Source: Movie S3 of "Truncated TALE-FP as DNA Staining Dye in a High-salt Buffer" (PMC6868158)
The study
The authors build tTALE-FP, a truncated TALE DNA-binding protein fused to a fluorescent protein, as an alternative to intercalating dyes such as YOYO-1, and test it as a stain for single large DNA molecules in vitro.

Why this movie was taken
It tests the stain during an enzyme reaction. No cells are present. Bacteriophage λ DNA molecules (48.5 kb, about 16.3 µm full contour length) are each tethered by one end, through biotin-avidin, to a PEG-coated coverslip in a flow cell, and stained with 2 nM tTALE-FP. Buffer flow can stretch the tethered molecules. The restriction enzyme XhoI, which has one recognition site in λ DNA, is introduced. White signal is tTALE-FP fluorescence on DNA; which fluorescent protein was used here is not stated. Single panel, wide-field fluorescence, 100 ms camera exposure; frame interval not stated and no clock or scale bar seen in the frames checked.

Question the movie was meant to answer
What happens to individual tTALE-FP-stained, tethered DNA molecules over time when XhoI is introduced under flow?

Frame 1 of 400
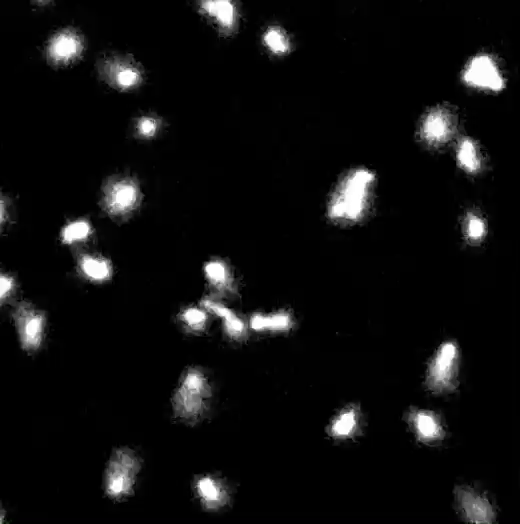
Each bright body is probably one λ DNA molecule, or a few close together, held to the coverslip by one biotinylated end and coated with tTALE-FP. Without flow, thermal motion folds such a long, flexible polymer into a random coil only a micron or two wide. Flow drags on the free part and pulls the chain out downstream of its anchor, and entropy recoils it when the flow stops. XhoI, a dimeric enzyme that needs Mg²⁺, cuts both strands at its single site, which lies about 33.5 kb along the standard λ map. A cut should therefore free the piece beyond the site and leave a shorter stub on the anchor. The experiment asks whether XhoI can still reach and cut its site through the bound protein, and whether the stain stays on during the reaction.

At this moment the DNA is relaxed: most molecules are compact, many with a dim halo where loose coil probably fluctuates around a denser core or out of focus. The few elongated ones point in different directions, so no strong flow is aligning them. They may be overlapping neighbours or chains stuck at a second point. Coiled DNA hides its length, so this frame cannot show whether any molecule has been cut.

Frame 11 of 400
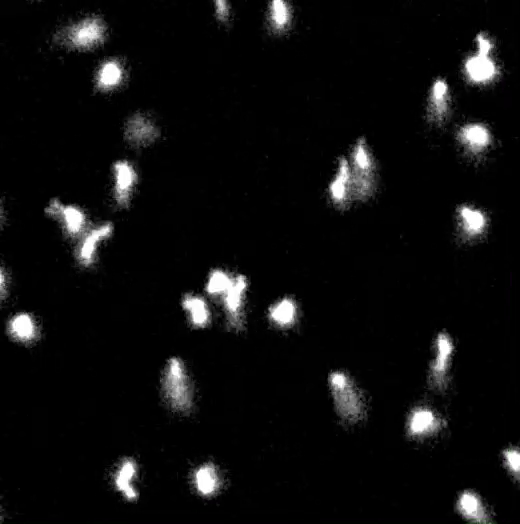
The tethered λ chains are still relaxed and are writhing thermally: each coil keeps changing shape as its segments diffuse, while its anchor holds it near the same spot. A dumbbell-shaped molecule in the central group contracts to a compact coil, and other coils extend into short arms or curved rods. This reversibility corrects my earlier suggestion of a second sticking point, at least for that molecule; thermal fluctuation fits better. The large body right of centre now resolves into two neighbouring chains, so it was probably two overlapping molecules.

Several chains now have a bright end and a diffuse tail along a roughly shared axis, possibly a hint of weak flow. Others point elsewhere and none is strongly stretched, so fluctuation explains this equally well. One small coil turns dim and broad, more likely by loosening or leaving focus than by losing stain. No fragment visibly leaves a tether, although coiling could still hide a cut.

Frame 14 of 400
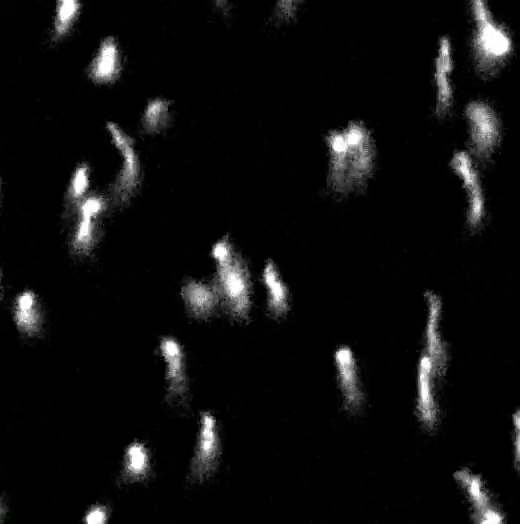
The λ chains have begun to uncoil along a shared axis, as expected if buffer flow is starting to drag on their free segments against the tethers. Over three frames, many compact coils draw out progressively into rods or plumes that lie nearly parallel, and the centres of most molecules move the same way by about one coil width, with little sideways drift. Thermal writhing alone would neither align nor displace so many chains together.

Extension is partial and uneven. One coil near the lower edge stays compact, and other chains remain broad and dim, probably because coil shape, height above the surface and length differ. The sharp end of each plume is the part that advances, while its diffuse tail reaches back toward the place where the coil sat at the start. The sharp end is therefore probably the free, downstream part and the tail leads to the anchor, perhaps blurred because it lies closer to the glass than the plane in focus. As chains lengthen they dim, probably because the same tTALE-FP is spread out rather than lost.

Compact coils shift too, as a tethered coil should when drag pushes its slack downstream. No chain visibly splits or abruptly shortens, so XhoI cutting is not yet evident.

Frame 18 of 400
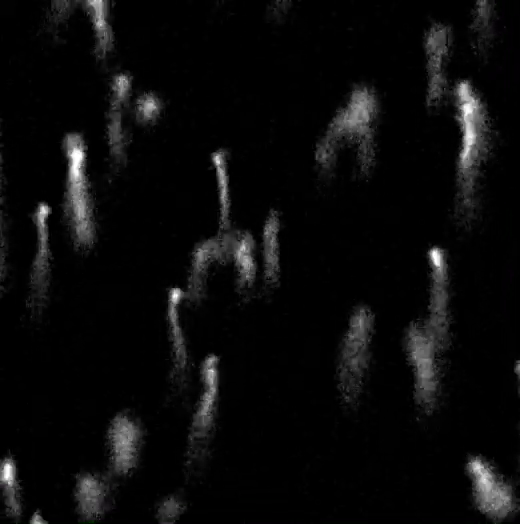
The flow is pulling the tethered chains out more strongly. Each anchor holds against drag on all the DNA downstream of it, so tension is highest there and fades toward the free end. The leading ends keep advancing in the direction they took before, and in several chains they are narrow and sharp, while the part running back to the anchor is broad and diffuse. That blur is the reverse of what tension would give, so focus above the surface explains it better than slack DNA. The small coil at the left edge stretches to over twice its length, while a small coil above it stays compact, perhaps because that molecule is shorter.

Stretching also sweeps neighbours across one another. The central group forms an arch that briefly appears continuous with the chain below, then that link fades. This is more likely overlap or a passing entanglement coming apart than XhoI cutting, because no freed piece drifts off and no stub recoils.

Most molecules shift downstream together with little sideways movement, as drag on tethered chains predicts. The chains stay visible along their length, so the flow has not grossly stripped tTALE-FP. Their summed light nevertheless falls by about a quarter, which stretching alone should not cause, so focus may be starting to drift.

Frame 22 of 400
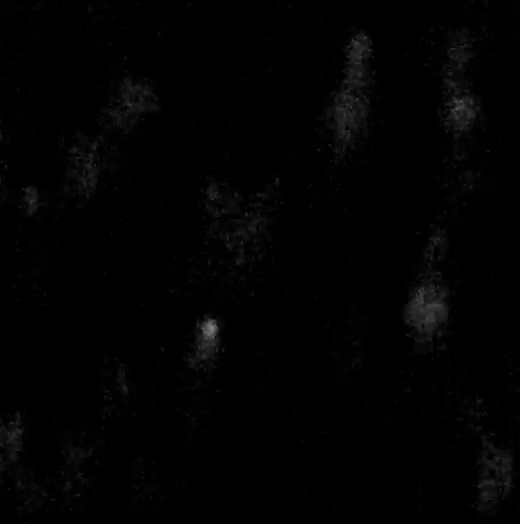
The stretched λ chains are probably sliding out of focus rather than losing tTALE-FP. Between frames 15 and 21 their outlines widen to roughly one and a half to two times, while their peaks dim, and by frame 22 almost all have nearly faded from view. Unbinding would dim a chain without broadening it, whereas a flow cell disturbed by the incoming solution could shift focus for every molecule at once. XhoI alone would not do this: a cut frees one piece and leaves a stained remnant. Some release by salt or Mg²⁺ in an enzyme buffer remains possible, since a related fluorescent-protein stain does leave DNA in a high-salt magnesium buffer (PMC4705684). Photobleaching fits poorly with so abrupt a drop.

The fading is uneven: thin chains at the left go early, while denser bodies at the right persist. The chain below the central group appears reduced to a compact spot. That spot lies near its leading end, so it is probably a remaining coil that outshines the blurred chain behind it, rather than a product of cutting. The central arch breaks up without a visible departing fragment.

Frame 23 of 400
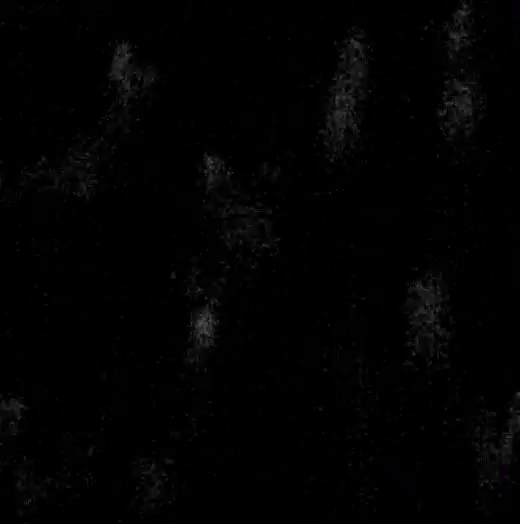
Most of the λ DNA still seems to be on its anchors, while its tTALE-FP signal weakens further. Faint, broad chains persist close to their previous positions, so the fade was not wholesale release of DNA. The dense molecules that had resisted now dim too: the lower central spot loses its peak, and the round body at the right becomes a longer, more even smear. Continued defocus explains this simply. The sharp ends of the upper-left and central chains look slightly clearer, which steady stripping of the stain would not produce, although some unbinding cannot be excluded at this signal level.

The lower central molecule shows weak signal on both sides of its spot, so its apparent shortening is better explained by a dim, extended chain than by cutting. No separating fragment is visible, but an XhoI cut could pass unseen here.

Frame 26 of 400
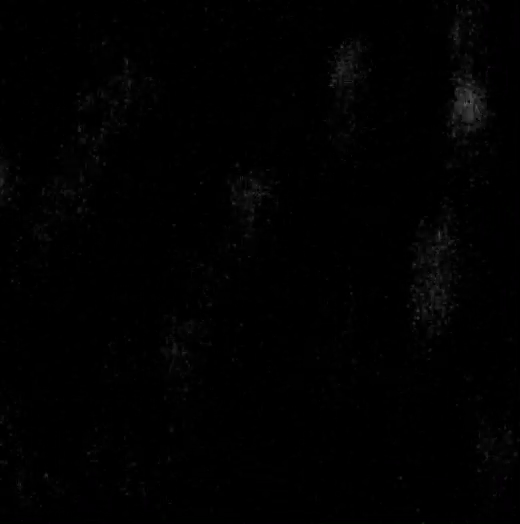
The λ chains are barely detectable, yet they remain near their anchors as broad, blurred patches, so the DNA has not been washed away. The patches change from frame to frame. The right-hand molecule brightens and tightens before loosening into a longer body, the upper-left one briefly brightens and then fades to a faint streak, and the upper-right one brightens later and ends as a compact spot. In other work, tethered DNA in shear flow shows cycles of stretching and recoil, so continuing flow may drive some of this, but with focus this poor the chain shapes cannot be read with confidence.

The brightenings come at different times in different molecules, so a lamp change alone does not explain them, and at least part of the tTALE-FP clearly remains bound. The lowest molecules keep fading, so some unbinding remains possible.

The upper-middle chain's bright part shortens, but its dim tail persists, which argues for redistribution or blur rather than an XhoI cut.

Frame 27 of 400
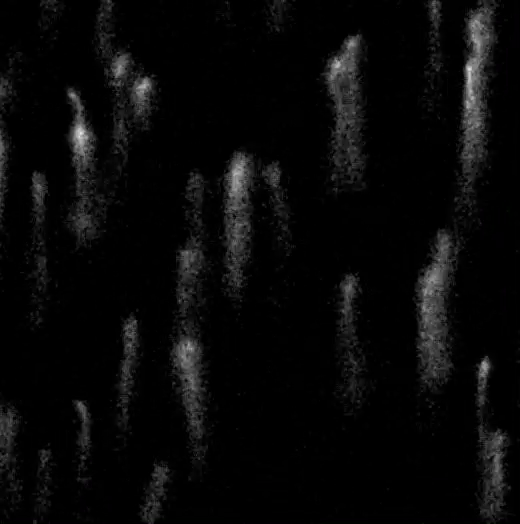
The λ chains are now held out firmly by flow, nearly parallel, and they still carry plenty of tTALE-FP. Within one frame they become visible again across the field, including thin chains near the bottom that had nearly vanished. The brightest molecules sit close to where they were, so these are probably the same tethered DNAs. Such a synchronous return fits restored focus, perhaps with a gap in the recording, better than protein rebinding from a 2 nM pool, though the unstated frame interval leaves rebinding possible. The chains are still broad, as expected if focus is only partly recovered.

Most chains are sharper at the upper, leading end and more diffuse toward the lower end, the same polarity as when flow first drew them out. Their anchors are therefore probably at the diffuse lower ends, upstream, still below the plane in focus. The upper-left molecule has a thin segment, a dense knot and a fainter clump, probably incomplete uncoiling or an overlapping neighbour.

Lengths differ, and one upper-left molecule remains short, but it may have started short or only partly uncoiled. No fragment visibly separates, so XhoI cutting is still not shown.

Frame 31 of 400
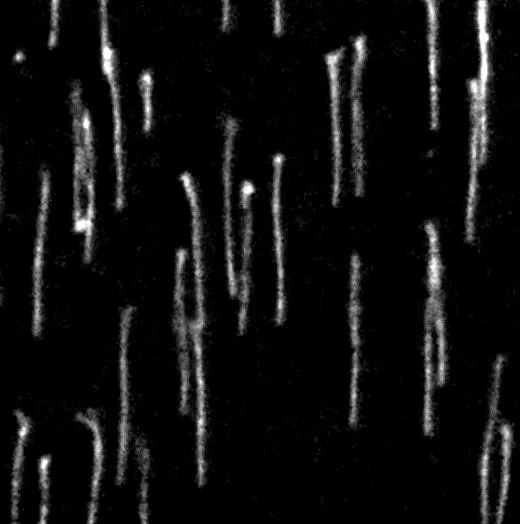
Flow now holds the λ chains nearly straight, and their stationary lower ends look like the biotin-avidin anchors. Those ends stay in place across the field and coincide with where the coils first sat, while the upper ends advance, retract, hook and swing sideways, as free ends should where tension is lowest. Bright upper tips probably contain residual coil. Flow therefore runs from the lower toward the upper ends.

The chains become narrow and sharp over about three frames, probably through both stronger stretching and recovered focus. Several broad bodies resolve into neighbouring pairs, including the central one, so they were overlaps rather than knots or splitting DNA. The summed tTALE-FP signal is back to what it was when the flow began, so the stain was not grossly stripped.

Most wholly visible chains reach similar lengths, suggesting they are still uncut. The short upper-left molecule spans about two-fifths of that length, but it was already short, so earlier breakage and XhoI cutting cannot be separated. No fragment visibly leaves.

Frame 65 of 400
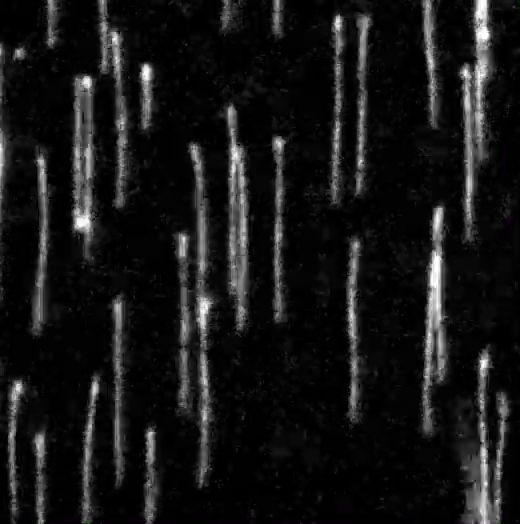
Drag on the λ chains now nearly balances their entropic elasticity, so they sit at a near-steady extension. Over the first several frames the free ends move farther downstream while the anchored ends stay put, and hooked tips near the lower edge straighten. After that the tips mostly sway and briefly thicken, as expected where tension is lowest.

Better alignment also resolves two apparently extra-long chains, upper left and center, into successive molecules overlapping end to end. Wholly visible chains are now similar in length, apart from the short upper-left one, so no XhoI cutting is evident. The enzyme may not have arrived or may still be searching for its site.

That short molecule spans almost two-fifths of the others. A chain cut at the XhoI site should leave roughly two-thirds or one-third of full length, depending on which end is tethered, so it is not a close match to either. It was short before, though, so breakage remains the simpler explanation. tTALE-FP still marks the chains along their length, so sustained flow has not stripped it.

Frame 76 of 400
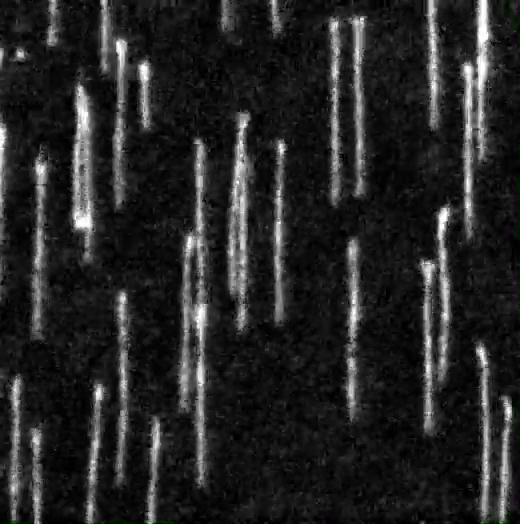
The λ chains remain near their steady flow-stretched extension, and no XhoI cut is visible. Thermal motion still moves them sideways, most where tension falls toward the free ends: upper tips sway, cross neighbours and shift slightly along the flow, while lower ends hold. The bright pair right of centre separates into two chains, overlaps again, then parts cleanly, so the extra brightness was two tTALE-FP-coated molecules superimposed rather than a local stain cluster or DNA coming apart.

At the right side, a diffuse bright body near the lower chains is followed within two frames by a larger one over the upper chains, which then clears. This is probably untethered stained DNA or an aggregate swept downstream. The chains there keep their lengths, so they are unlikely to be its source.

The short upper-left molecule swings but does not shorten. A haze meanwhile rises evenly between the chains, and the chains brighten by a similar amount. That pattern fits light added everywhere better than extra tTALE-FP binding. It may mark new solution carrying enzyme and free stain reaching the field, though a changed display offset would look the same.

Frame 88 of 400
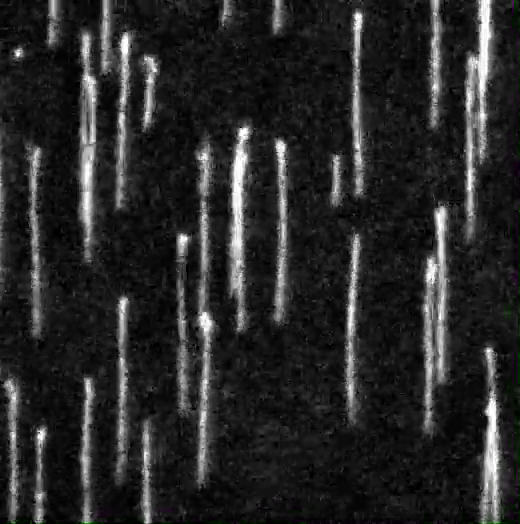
XhoI has probably now cut its first molecule in this field, and the freed piece is seen leaving. The left chain of the parallel pair above and right of centre is full length at frame 86. At frame 87 a gap separates a short stub on the unmoved anchor from the rest of the chain, which is already being carried downstream, and by 88 only the stub remains. The stub spans about a quarter of the former length. XhoI's site should leave about 31% (15 kb) if the end nearer the site is tethered, and a shorter chain feels less tension, so it should stretch slightly less. Shear breakage remains possible for a single event. Light-induced breakage is less likely, since a related fluorescent-protein stain did not mediate photocleavage in other work (PMC4705684). The stub keeps its tTALE-FP, and the neighbour stays intact.

In the upper-left pair, a bright clump near an anchor disappears and a tip advances downstream to near full length, probably as snagged slack is released. A streaky mass briefly overlies the central pair, probably passing free DNA, since both chains persist.

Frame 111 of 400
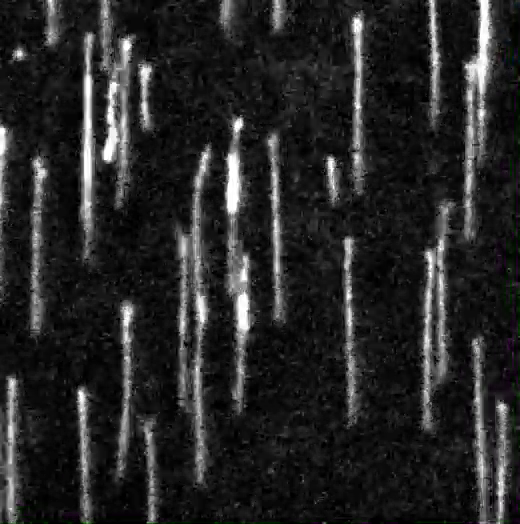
XhoI has probably cut a second visible molecule, the right member of the central pair. Until frame 106 its chain and its neighbour overlap as one continuous bright line. From 107 only a stub of about a quarter of full length stands on the right-hand anchor, matching the first stub as one cut site should. In the same frame a dense bright segment appears on the downstream part of the surviving neighbour, and the signal there does not fall, so the freed piece has probably caught on that neighbour instead of washing away.

At the same moment the second chain from the left along the lower edge lets go. Its visible downstream half is in place at 106, displaced downstream at 107 and gone at 108. Its anchor lies beyond the field, so XhoI leaving a 15 kb stub out of view and loss of the whole tether both fit.

The first stub swings but neither shortens nor extends, as expected of a finished double-strand cut, and it keeps its tTALE-FP.

Bright bodies cross the field from below around frames 92 and 107–110, advancing up to most of a chain length per frame. Free DNA feels no tether tension, so it stays partly coiled and bright; these may be fragments cut upstream, or aggregates. The strand below the central anchors and the bright body at upper left at frame 111 were both farther upstream a frame earlier, so they are probably in transit too. Most other chains remain near full length, so cutting is asynchronous.

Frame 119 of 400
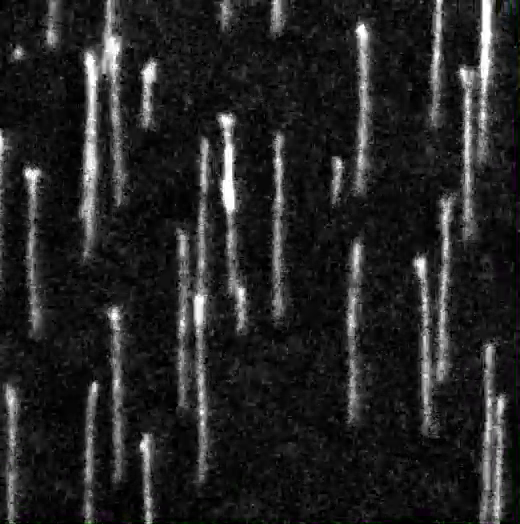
No further XhoI cut is clear in this stretch, and the second stub, the right member of the central pair, now stands apart from its neighbour. It still spans about a quarter of full length, closely matching the first. Both stubs keep their tTALE-FP, which supports cutting of DNA that still carries stain.

The strand upstream of this anchor and the extra bright body at upper left both vanish by frame 112, as expected of free DNA passing through. Another loose body enters from below and travels past the central chains over frames 112–116, directly confirming the flow direction. It is shorter and brighter than tethered chains, probably partly coiled, and its speed shows why a departing fragment stays in view for only a frame or two.

The bright segment on the surviving central chain stays put along its length and swings with it. This supports attached DNA, most simply the piece freed from the neighbouring molecule. Other chains keep their lengths.

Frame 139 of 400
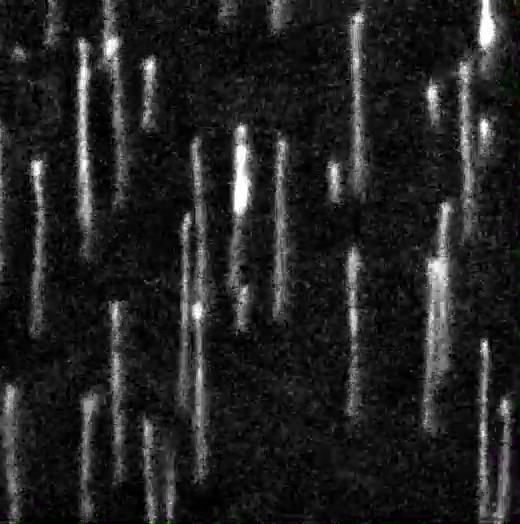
XhoI has probably cut two more molecules, both at upper right, which makes four visible stubs. The rightmost chain is continuous at frame 128 and a stub by 129. Its neighbour is full length at 132. At 133 a gap parts its stub from the downstream piece, which is gone at 134. The anchors hold throughout. All four stubs span a little under or about a quarter of full extension. Random shear or light-induced breaks would give scattered lengths, so this repetition favours one sequence-specific site, with the 15 kb end tethered. The stubs still carry tTALE-FP, so the stain has not blocked cutting.

The short upper-left molecule stays clearly longer than these stubs, so it was probably broken beforehand rather than cut by XhoI.

The bright upper-left chain briefly shows two separate tips, so it is probably two overlapping molecules. A bright strand crosses the lower field at frame 136 and is gone by 139, probably free DNA carried from upstream. Most other chains remain near full length.

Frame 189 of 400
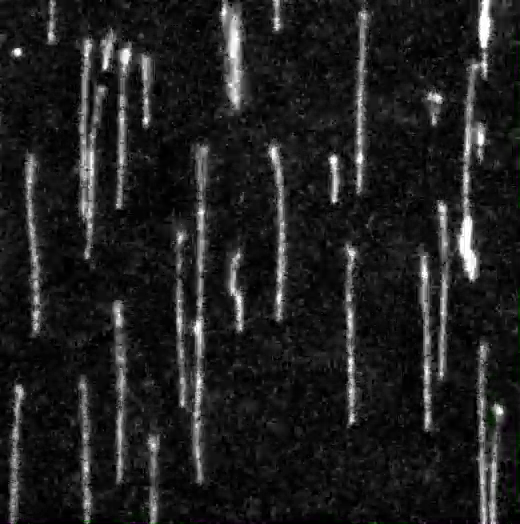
XhoI has probably cut two more molecules, bringing the visible stubs to six. At upper left, the chain running out of the field is continuous at frame 172 but only an anchored stub by 181. The surviving central chain still carries its bright segment at 181. By 189 that downstream part is gone, leaving a stub that overlaps the earlier one end to end as a single kinked line. Both new stubs are again about a quarter of full length, strengthening the case for one specific site over random breakage.

At 189 a bright, partly coiled body lies directly downstream of the central stub, possibly its freed 33.5 kb piece, although another bright body at right shows that unrelated DNA is also passing.

The bright upper-left chain separates into two near-full-length molecules, confirming the overlap I suspected. Stubs and intact chains alike keep tTALE-FP. Many chains remain uncut, so cutting is still asynchronous, as expected if each molecule independently waits for XhoI to find its site.

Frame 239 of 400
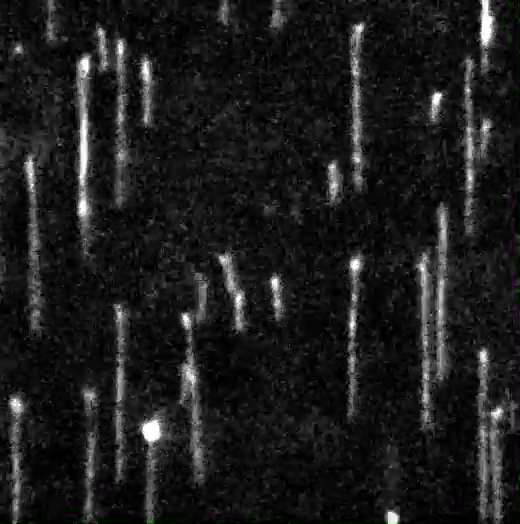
XhoI has probably cut three more molecules, all near the central group, bringing the visible stubs to nine, and freed pieces are caught leaving. The first is the downstream member of the end-to-end pair left of the central stubs, whole at frame 191 and reduced to its anchored base by 193. The full-length chain just right of those stubs thins at one point at 206. By 207 its downstream piece has moved well ahead and a separate stub stands on the anchor. The third, beside the lower member of the pair, is intact at 223. At 224 its freed piece lies beyond a clear gap, and by 226 it has left the field. Each stub again keeps about a quarter or slightly less of full length, as expected of one site. A piece that separates whole and drifts off, while the anchor keeps a stub, is what a double-strand cut should produce.

A long strand beside the second stub at 214 is gone by 222. It appears well after that chain was cut, so it is passing DNA rather than the freed piece. The earlier bright bodies have also cleared, so they were in transit, whereas a compact one stays on a lower-left chain's tip from 229 to 239, probably snagged DNA or an aggregate.

Stubs and uncut chains still carry tTALE-FP.

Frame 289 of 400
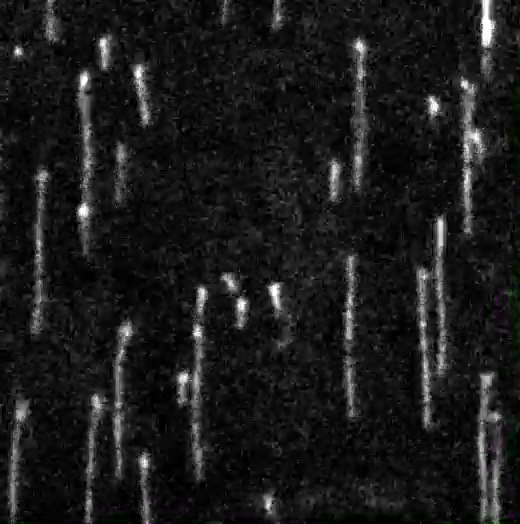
XhoI has probably cut two more molecules, bringing the visible stubs to eleven. One is hidden in the bright upper-left overlap. At frame 240 part of that line runs off downstream, and from 241 a single chain is left, about half as bright. The anchor belonging to the lost chain keeps a base of little more than a quarter of full length, whose free end overlaps the survivor's base as a steady bright spot. The other is the chain to the right of that pair, continuous at 280. At 281 only its anchored base remains, while its freed piece is just leaving the field. This stub spans about a third of the former length, longer than the others, so a break at another place is possible for this one molecule. Both keep their tTALE-FP. Two cuts here against three in the previous 50 frames fit random waiting times in so few molecules.

One central stub drops abruptly from a quarter to a sixth of full length around frame 255. XhoI has no second site to explain this, so its tip has probably stuck or folded, or the stub has broken.

Between about 281 and 289 the free ends of most intact chains retreat toward unmoved anchors, and several stubs tighten. Such a shared, modest recoil probably means flow weakened; cutting would shorten single chains abruptly.

The apparently longer chain left of the central stubs is an intact molecule whose tip now overlaps the base of a stub downstream. The bright body on the lower-left chain's tip has left by 247, and other bright bodies pass over chains that stay full length, as free DNA or aggregates would.

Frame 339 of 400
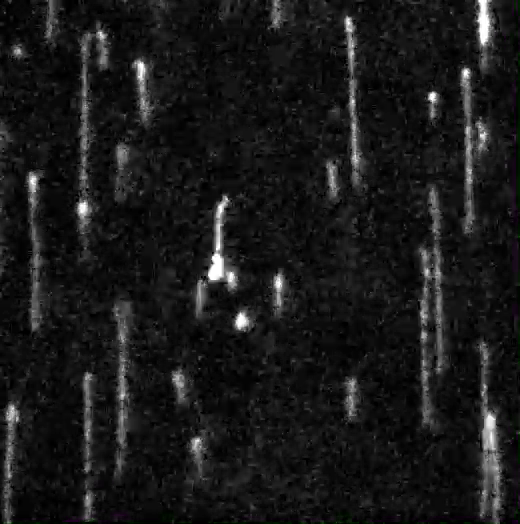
XhoI has probably cut two more molecules, bringing the visible stubs to thirteen. The intact chain left of the central stubs is reduced to its anchored base at frame 292, exposing the separate downstream stub that its tip had overlapped. The isolated chain right of centre is whole at 302. At 303 a gap opens above its base, and by 304 the severed part has moved ahead over the chain downstream. Both stubs keep about a quarter of full length, and their tTALE-FP, matching the earlier cuts. A lower-left chain anchored outside the field is displaced downstream at 336 and gone at 337, so cutting and whole-tether loss both remain possible.

Intact chains are shortest around frames 290–297, about 15% below their earlier length, then gradually re-extend while their anchors hold, which supports a brief weakening of flow. One central stub instead shrinks steadily from about 285 and stays a compact bright spot, perhaps because its free end is stuck or a passing aggregate has caught on it. It does not re-open with the other chains, so weak flow alone does not explain it.

A very bright strand enters from below at 331. A similar one lies upstream of the central stubs at 338 and over them at 339, so it is probably loose DNA or aggregate passing through.

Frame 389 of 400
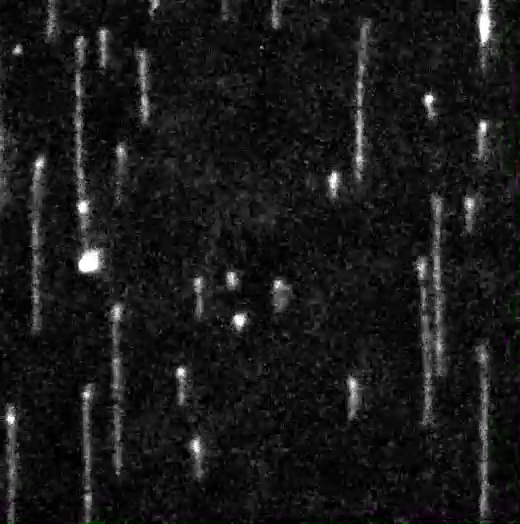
XhoI has probably cut one more molecule, at the right side, bringing the visible stubs to fourteen. This chain is still near full length at frame 386. At 387 only its anchored base remains, with a piece of the rest visible farther downstream, and the stub is slightly under a quarter of the former length, matching the earlier cuts. Six wholly visible chains are still uncut, so cutting remains asynchronous even this late, perhaps because XhoI is scarce or some sites are hard to reach. Stubs and intact chains alike keep tTALE-FP, so neither flow nor the reaction has stripped it.

At lower right, the right-hand chain of the pair, present since flow began, gathers into a compact body at 348 and is gone at 349. Its base lies outside the field, so cutting and tether loss both fit, but passing DNA does not.

The strand over the central stubs moves downstream at 340 and has left by 341, so it was in transit. A bright body arrives beside the upper-left anchor at 378 and stays to 389, so it is probably snagged DNA or aggregate. The compact central stub has not reopened, which favours lasting attachment or folding.

